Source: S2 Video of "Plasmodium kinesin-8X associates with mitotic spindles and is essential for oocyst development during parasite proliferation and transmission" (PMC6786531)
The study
The authors test the motor activity of kinesin-8X in vitro, locate the protein through the life cycle of this rodent parasite, delete its gene, and compare the mutant with its GFP-expressing parent line (WT-GFP) at each stage.

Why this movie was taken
It is part of the phenotyping of the ookinete, the motile stage that crosses the mosquito gut wall. According to the caption it shows ookinetes of the deletion line (Δkinesin-8X); S1 Video is the WT-GFP counterpart. Ookinete culture was mixed with an equal volume of Matrigel and set under a coverslip. Single greyscale panel; no fluorescence marker is visible. The methods give one frame every 5 s for 150 cycles, but this file has about 200 frames, so its timing is uncertain. No clock or scale bar is printed. The identification rests on caption and file order; the wide field, with many rounded cells and no label, does not itself confirm it.

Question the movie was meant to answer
Do ookinetes lacking kinesin-8X glide, and how does their movement compare with that of WT-GFP ookinetes?

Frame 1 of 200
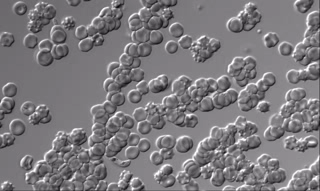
The ookinete, a motile zygote-derived cell, is the actor here, and the mouse red cells carried over from the blood are its surroundings. In *Plasmodium*, other work shows that ookinetes glide without cilia or crawling protrusions: myosin A, anchored in the pellicle beneath the plasma membrane, pulls on short actin filaments coupled to surface adhesins such as CTRP. The adhesins grip the substrate, here Matrigel, and their rearward transport drives the cell forward, often on a corkscrew path. Subpellicular microtubules brace the elongated body. Kinesin-8 motors act on microtubules, so deleting kinesin-8X asks whether gliding needs this motor, perhaps indirectly through cell shape or polarity, or can run on actomyosin alone.

At the start, one slender, curved cell lies against the lower edge of a red-cell cluster, shaped unlike the discs around it. It is probably an ookinete, which would mean that this parasite reached an elongated form. The red cells have stacked and clumped, and many are spiky echinocytes, a membrane change commonly caused by culture conditions or ageing; they have no gliding machinery, so they can serve as landmarks. One frame cannot show whether the curved cell is moving, and its genotype rests on the caption.

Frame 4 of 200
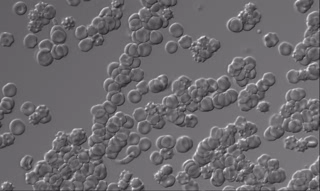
The elongated parasite is now moving under its own power, which strengthens its identification as an ookinete. Over three frames its front end advances by somewhat less than one red-cell diameter, curving up from the cluster's edge until it overlaps a neighbouring red cell, and its rear follows. Nearly all the other red cells stay in place, so flow or stage drift cannot explain this. The overlapped red cell and its neighbour shift slightly, probably pushed by the advancing parasite.

The body stays slender and bent as it travels and turns, with no visible protrusion, as expected if pellicle-anchored myosin drives adhesins rearward while the microtubule-braced body keeps its curvature. The turn would fit part of a corkscrew path, though so short an arc cannot show a helix.

If the caption's genotype holds, this cell can glide without kinesin-8X. Whether it matches WT-GFP speed remains open, because the frame interval is uncertain.

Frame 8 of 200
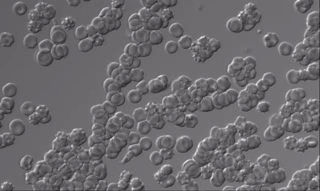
The ookinete keeps gliding and now presses into the red cell ahead of it. Its rear moves forward by about a third of a red-cell diameter, no less than before, but a dark granule near its front slows from about a quarter of a diameter per frame before contact to a tenth or less after it. The obstacle is therefore probably slowing the front while the rear catches up. The red cell, rounded before, becomes angular and folded around the parasite's front, and the cell beyond it shifts slightly. A red cell has only a soft spectrin-supported membrane, so it probably yields passively to the parasite's thrust.

At the same time the parasite loses its visible bend and looks shorter and straighter, with a tapered rear. A curved, microtubule-braced cell would look this way if it rolled about its long axis, as in corkscrew gliding, or tilted in depth. Some of its front may also be hidden by the red cell, so true shortening is not shown. Dark granules inside are probably hemozoin inherited from the female gametocyte.

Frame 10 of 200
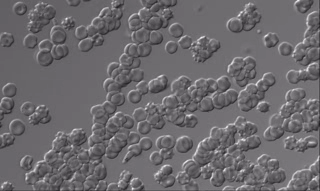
The ookinete creeps on against the red cell without stopping. Its tapered rear advances by about a tenth of a red-cell diameter, and a dark granule in the rear moves forward along the body by the same amount, at the same slow pace per frame as since contact. The folded red cell keeps much the same shape and place, so the parasite is probably gaining ground under or over it rather than pushing it along. Steady, slow progress fits an obstacle that resists the actomyosin thrust better than one of the pauses known in gliding *Plasmodium* stages, although weak grip of the adhesins on the Matrigel could also limit the pace.

The rear now meets the front at a slight angle, so a hint of the body's bend may be returning. A curved cell rolling slowly about its long axis could do this, but the change is too small to establish rotation. Slowing in one cell pressed against a neighbour says little about kinesin-8X, since a wild-type ookinete could be held up in the same way.

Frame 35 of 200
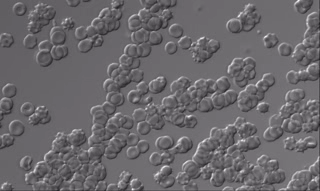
The ookinete's slow push succeeds: it slips past the folded red cell and glides about three red-cell diameters to the next cells. Its front first emerges on the far side while the tapered rear still trails on the near side, so part of the body was hidden and the earlier shortening was only apparent. Once released, the red cell springs back to a disc, as expected of an elastic spectrin skeleton. The parasite then threads between neighbouring cells and ends by indenting the next large red-cell pair, so it keeps enough grip and thrust to squeeze through obstacles.

A second elongated cell, probably another ookinete, emerges from a dark, distorted red-cell pair higher up, then swings sideways and presses into a neighbouring red cell. Most other cells stay in place, so both move actively, probably by actomyosin gliding. If the genotype is right, gliding without kinesin-8X is not limited to one parasite; its speed relative to WT-GFP remains unmeasured.

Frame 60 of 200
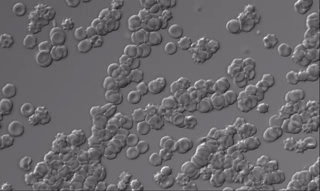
Both ookinetes glide in opposite directions, which no flow or drift could produce, so each generates its own thrust. The first passes through the outline of the red-cell pair, emerges on the far side, crosses the short gap and reaches the stacked cluster. It probably slides over or under these cells rather than invading them: the pair rounds up again behind it, although the neighbouring pair has been pulled apart.

The second looks short beside its red cell, then becomes slender as it glides away, so it was probably tilted or partly hidden. It enters the chain of red cells and slows there, wedged between cells that bend around it.

Each covers roughly two to three red-cell diameters despite obstacles. If frames were 5 s apart and a mouse red cell is about 6 µm, that is several µm per minute, within the range reported for wild-type ookinetes. With the timing uncertain, this argues against a severe gliding defect, not for equality with WT-GFP.

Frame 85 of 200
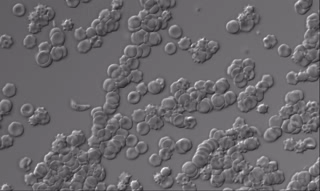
Both ookinetes force their way through packed red cells, and the second breaks free. It slips between cells of the chain, its front emerging first as a hooked tip, then its rear follows into open space. There the body is first arched one way, then almost straight, then bent the other way as its front turns aside. A reversing bend is more than one planar arc would show by sliding along itself. It fits a corkscrew-shaped cell rotating as it advances, the form and motion described for wild-type ookinetes (PMC4286792), though active bending or tilt remains possible. Its front advances less per frame once outside, so leaving the obstacle does not speed it up; grip on the Matrigel probably matters too.

The first is largely hidden, but a travelling zone of distorted cells and dark granules, probably its hemozoin, crosses the upper cluster in the opposite direction. A smooth curved edge at the far end is probably its front.

Behind both parasites, red cells settle back into tidy stacks, a passive result of elasticity and mutual adhesion. Thrust and directional persistence thus appear intact in this presumed mutant; equality with WT-GFP is untested.

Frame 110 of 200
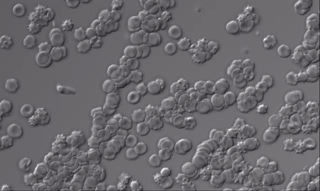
Both ookinetes stay motile, and the second makes two turns in opposite senses for a net gain of about one and a half red-cell diameters. Each turn begins at the front: the tip swings aside, the bend then stays at nearly the same place in the Matrigel, and the rest of the body slides through it until the rear has lined up behind. Between the turns the body stands upright, nearly straight and partly out of focus, and hardly advances in the plane, so it is probably moving through depth. Each part of the cell thus follows the path of the part ahead. A corkscrew-shaped cell threading along its own helix would do this, as would a flexible body following its tip; a flat, rigid crescent rolling in place would not carry the bend from front to rear.

The first ookinete confirms that the smooth edge seen earlier was its front. It bridges the gap to the next red-cell pair with a thin, tapered rear, folds the pair as it passes, then disappears into the cluster beyond, where moving dark granules probably mark it. The pair then rounds up, again suggesting passage over or beneath these cells.

Thus turning and sustained thrust both persist in these presumed mutants. The slow net gain alone does not show a defect, since net displacement underestimates a helical path.

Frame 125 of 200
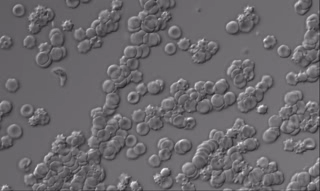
The second ookinete repeats its pair of turns, which makes corkscrew gliding more likely than a chance reorientation. From lying sideways its front again swings toward upright, the body slides through the bend until it stands straight, advance in the plane nearly stops, and the front then hooks to the side as before, with the tapered rear trailing. The same poses return about 26 frames after their first appearance, and the cell has by then advanced about one body length. Bends of alternating sense, passing from front to rear at a regular interval, are what a helical path looks like from the side. Its net gain over this interval is only about one red-cell diameter, probably because much of the path goes into rotation and depth; intermittent adhesion could add to this.

The first ookinete remains hidden, but a zone of folded cells and dark granules moves along the lower edge of its cluster toward the spiky cells, which then shift. The cells behind it round up, so it is probably still pushing through.

Regular turning with slow advance suggests that presumed mutants retain helical gliding, though pitch and speed need comparison with WT-GFP.

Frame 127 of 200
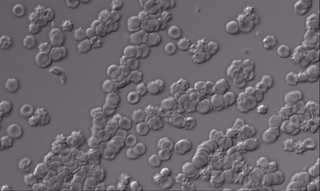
The second ookinete continues the forward phase of its turn, gliding slowly along its own curved axis. Its front advances left by roughly a fifth of a red-cell diameter while its tapered rear is drawn up by a similar or smaller amount. More of the body now lies ahead of the bend and less behind it, and the dark granules, probably hemozoin, sit in the leading part. Nearby red cells stay put, so this is self-propulsion. Adhesins carried rearward by pellicle myosin would draw the body through the bend in this way. This short step cannot add another corkscrew turn.

The first ookinete also keeps moving, although its outline is hidden: dark granules, probably its hemozoin, shift by about a quarter of a red-cell diameter among the spiky cells, toward the field edge, and the cells around them change shape. Both presumed mutants thus glide at the same time, but so small a step gives no useful comparison with WT-GFP speed.

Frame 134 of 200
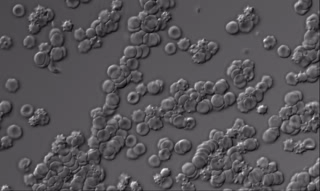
The second ookinete glides into the red-cell trio ahead and pushes its front between or beneath two of the cells. Its bend first nearly disappears as the rear swings up into line behind the front. The front then reaches the trio and disappears from view, leaving a short, curved, tapered rear outside. The rear moves most early and little after contact, so the red cells probably resist its thrust, as they did when the first ookinete was slowed. The left-hand red cell shifts outward and gains a crease, consistent with a soft cell wedged aside, whereas isolated red cells stay put.

The loss and partial return of the bend would fit the corkscrew sequence continuing, but the front is now hidden and the body does not swing upright, so this is not a clear repeat of the earlier turn.

The first ookinete continues toward the field edge: its presumed hemozoin granules move on by about half a red-cell diameter, the cells behind them settle, and a spiky cell beside them is drawn out into a smooth arc, probably stretched over the passing body. Both presumed mutants thus still push through obstacles, though slowing at one says nothing specific about kinesin-8X.

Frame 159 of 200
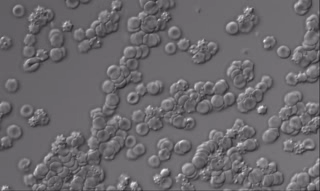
The second ookinete drives its whole body into the red cells, and one of them wraps around it. Dark granules, probably its hemozoin, pass into the group first. The tapered rear then thins and disappears, as rear-directed adhesin transport would draw the body inward. The supposed creased red cell now proves to be two stacked cells: the parasite parts them, pushing one up against a neighbouring disc while the other bends into a crescent and finally folds around a slit.

This folded cell is displaced by a little under one red-cell diameter away from the entry side, and the adjoining spiky cell follows, probably through mutual adhesion. The parasite may be cradled in the fold or lie beneath it; invasion is unlikely, since ookinetes are not known to invade red cells.

The first ookinete probably leaves the field. Its granules reach the edge and are lost there, the spiky cell that had been drawn into a smooth arc stays stretched for most of the interval, then springs back to its spiky form, and the cluster falls quiet. Sustained thrust thus persists in this presumed mutant, but the obstacle prevents a fair speed comparison with WT-GFP.

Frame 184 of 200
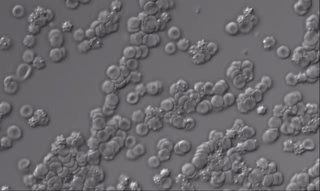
The second ookinete frees itself from the red cell that had folded around it and glides on, a net gain of about two red-cell diameters. The wrapped cell first swings upright with dark granules in its slit. The parasite's front then emerges on the side away from entry, and the granules, probably hemozoin, follow it across the gap to an isolated red cell. A thin strand briefly trails behind, most likely the tapered rear, although a stretched membrane tether is possible. The parasite ends compact against or over that cell, probably curled or tilted.

The released red cell reopens into a whole disc, which supports temporary wrapping rather than invasion. It has moved in the parasite's direction, and the adjoining disc and spiky cell follow, consistent with adhesion between red cells.

After a quiet spell, the cluster across the field stirs again: a spiky cell is pushed outward and a slender curved outline with dark granules appears beside it, probably an ookinete. It could be the first one returning from beneath the focal plane or a third one that had been hidden. The second presumed mutant thus regains forward gliding after confinement; comparison with WT-GFP speed remains open.

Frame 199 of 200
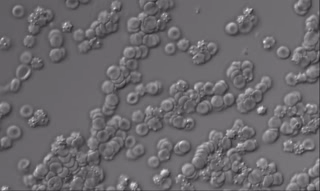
The second ookinete uncurls from the isolated red cell and glides on toward the field edge. It first lies alongside the cell as a slender body with dark granules beside it, then slides past, leaving a long, blurred strip ahead; it is probably moving out of the focal plane as well as forward.

The red cell, turned nearly edge-on, shifts backward until it meets the larger disc behind. That disc and the cells attached to it are meanwhile drawn forward by up to about half a red-cell diameter; the disc lengthens along the line joining it to the red cell and narrows across it, then partly rounds up and the group recoils as the parasite departs. Cells approaching each other while the disc is stretched suggest tension in a membrane link between them, although tilting of the disc could add to its narrow look. This makes the membrane-tether reading of the earlier strand more plausible. The ookinete's rearward-moving adhesins could also carry an attached red cell backward, but these frames cannot separate the two.

In the cluster across the field, the curved body with dark granules straightens and turns, and granules appear along one side of a disc, which rounds up beside them; the parasite there, the first or another, is active too. Visible presumed mutants thus still glide at the end, arguing against an essential role for kinesin-8X; equality with WT-GFP speed needs measured tracks.

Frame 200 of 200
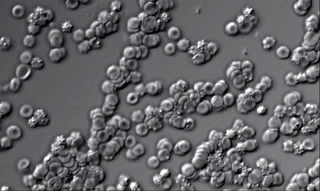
The system barely changes over this last single step. The red cells keep their positions and shapes, and the sharper relief across the whole field is a uniform contrast change, not a response of the cells. The second ookinete is still only a faint, blurred strip at the field edge beside the red cell it passed. Its outline looks slightly different, but the contrast change prevents reading that as further gliding or a stop. The red cell and the larger disc behind it hold their contact, so membrane adhesion probably keeps them together without further pulling.

In the opposite cluster, the dark granules stay in place against a red cell. They probably mark the parasite that turned there, the first ookinete or another.

Earlier frames therefore carry the answer: at least two presumed Δkinesin-8X ookinetes glided, turned and pushed through red cells, so the motor appears dispensable for gliding, probably because actomyosin supplies the thrust. Whether their speed equals WT-GFP needs tracks from both movies with known timing.

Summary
Ookinetes glide without visible protrusions. Other work shows that pellicle-anchored myosin A drives actin-coupled adhesins rearward while subpellicular microtubules brace the curved body. Mouse red cells, which cannot move themselves, serve as landmarks and soft obstacles.

The first presumed mutant parasite is gliding by frame 4 and slows, without stopping, against a red cell around frames 5–10. By frame 35 it has slipped past, and by frame 60 it reaches a larger cluster. It crosses to the next cluster around frames 87–100; its granules then travel to the field edge by about frame 136, where it probably leaves. The second emerges from red cells by frame 35, gliding the opposite way. It squeezes through a chain into open space by frame 85 and repeats a pair of opposite turns up to frame 125. It wedges into red cells by frame 159, where one folds around it, leaves by frame 184, and fades at the field edge by frame 199. From about frame 175 a curved body with granules stirs the cluster across the field; it may be the first returning or a third. Released red cells regain their discs, favouring temporary deformation over invasion. At a nominal 5 s per frame, the movie lasts about 17 min, but this timing is uncertain.

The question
The movie answers partly. Yes, ookinetes presumed to lack kinesin-8X glide: two move independently in opposite directions among mostly stationary red cells (frames 4–60), and both continue through obstacles, the first to the field edge (about frame 136) and the second across open space to the end (frames 85–199). Kinesin-8X therefore appears dispensable for gliding, assuming the caption's genotype is right.

The comparison with WT-GFP shows no sign of a slower mutant. Between frames 35 and 110 the second parasite's front covers nearly six red-cell diameters, roughly 5 µm per min if frames are 5 s apart and red cells 6 µm wide; reported wild-type speeds are about 5–10 µm per min (PMC4286792). In open space (frames 81–131) it gains about 1.9 body lengths in 50 frames, whereas the fastest of three WT-GFP ookinetes followed in S1 Video gains about 2.7 in 199. Advance per complete turn, which needs no clock, is similar: about 0.9 body length here and 0.7 in that WT-GFP cell. So few cells, uncertain frame intervals and different surroundings cannot show equality or a faster mutant.

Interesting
1. The second ookinete's turns alternate in sense and recur about every 26 frames (frames 85–125). Each bend starts at the front and stays nearly fixed in the Matrigel while the body slides through it, as a corkscrew-shaped cell following its own helix would do. The WT-GFP cell repeats similar poses about every 56 frames. I am fairly sure of the sequence, moderately sure that it is helical. Fast three-dimensional imaging of both genotypes would give pitch, handedness and speed.

2. The red cell that folded around the parasite moves with it, and its neighbours follow (frames 159–184). Then this group is drawn forward and its disc stretched, while an isolated red cell shifts back to meet it and the group recoils (frames 184–199). Forward dragging is fairly clear; a membrane tether is likely for the rest, and backward transport by parasite adhesins is a guess. Beads or labelled red-cell membranes, with actin inhibitors or adhesin mutants, could separate transport from tethering.

3. Several isolated, already spiky red cells become more compact and round up, their spikes blunter or fewer, while one smooth cell turns angular and others keep smooth rims (frames 4–199). The preparation may be drying, losing ATP or responding to glass, which could also affect gliding. I am moderately sure of the change but not its cause. Sealed chambers and controlled osmolarity, with speed tracked over time, would test this.

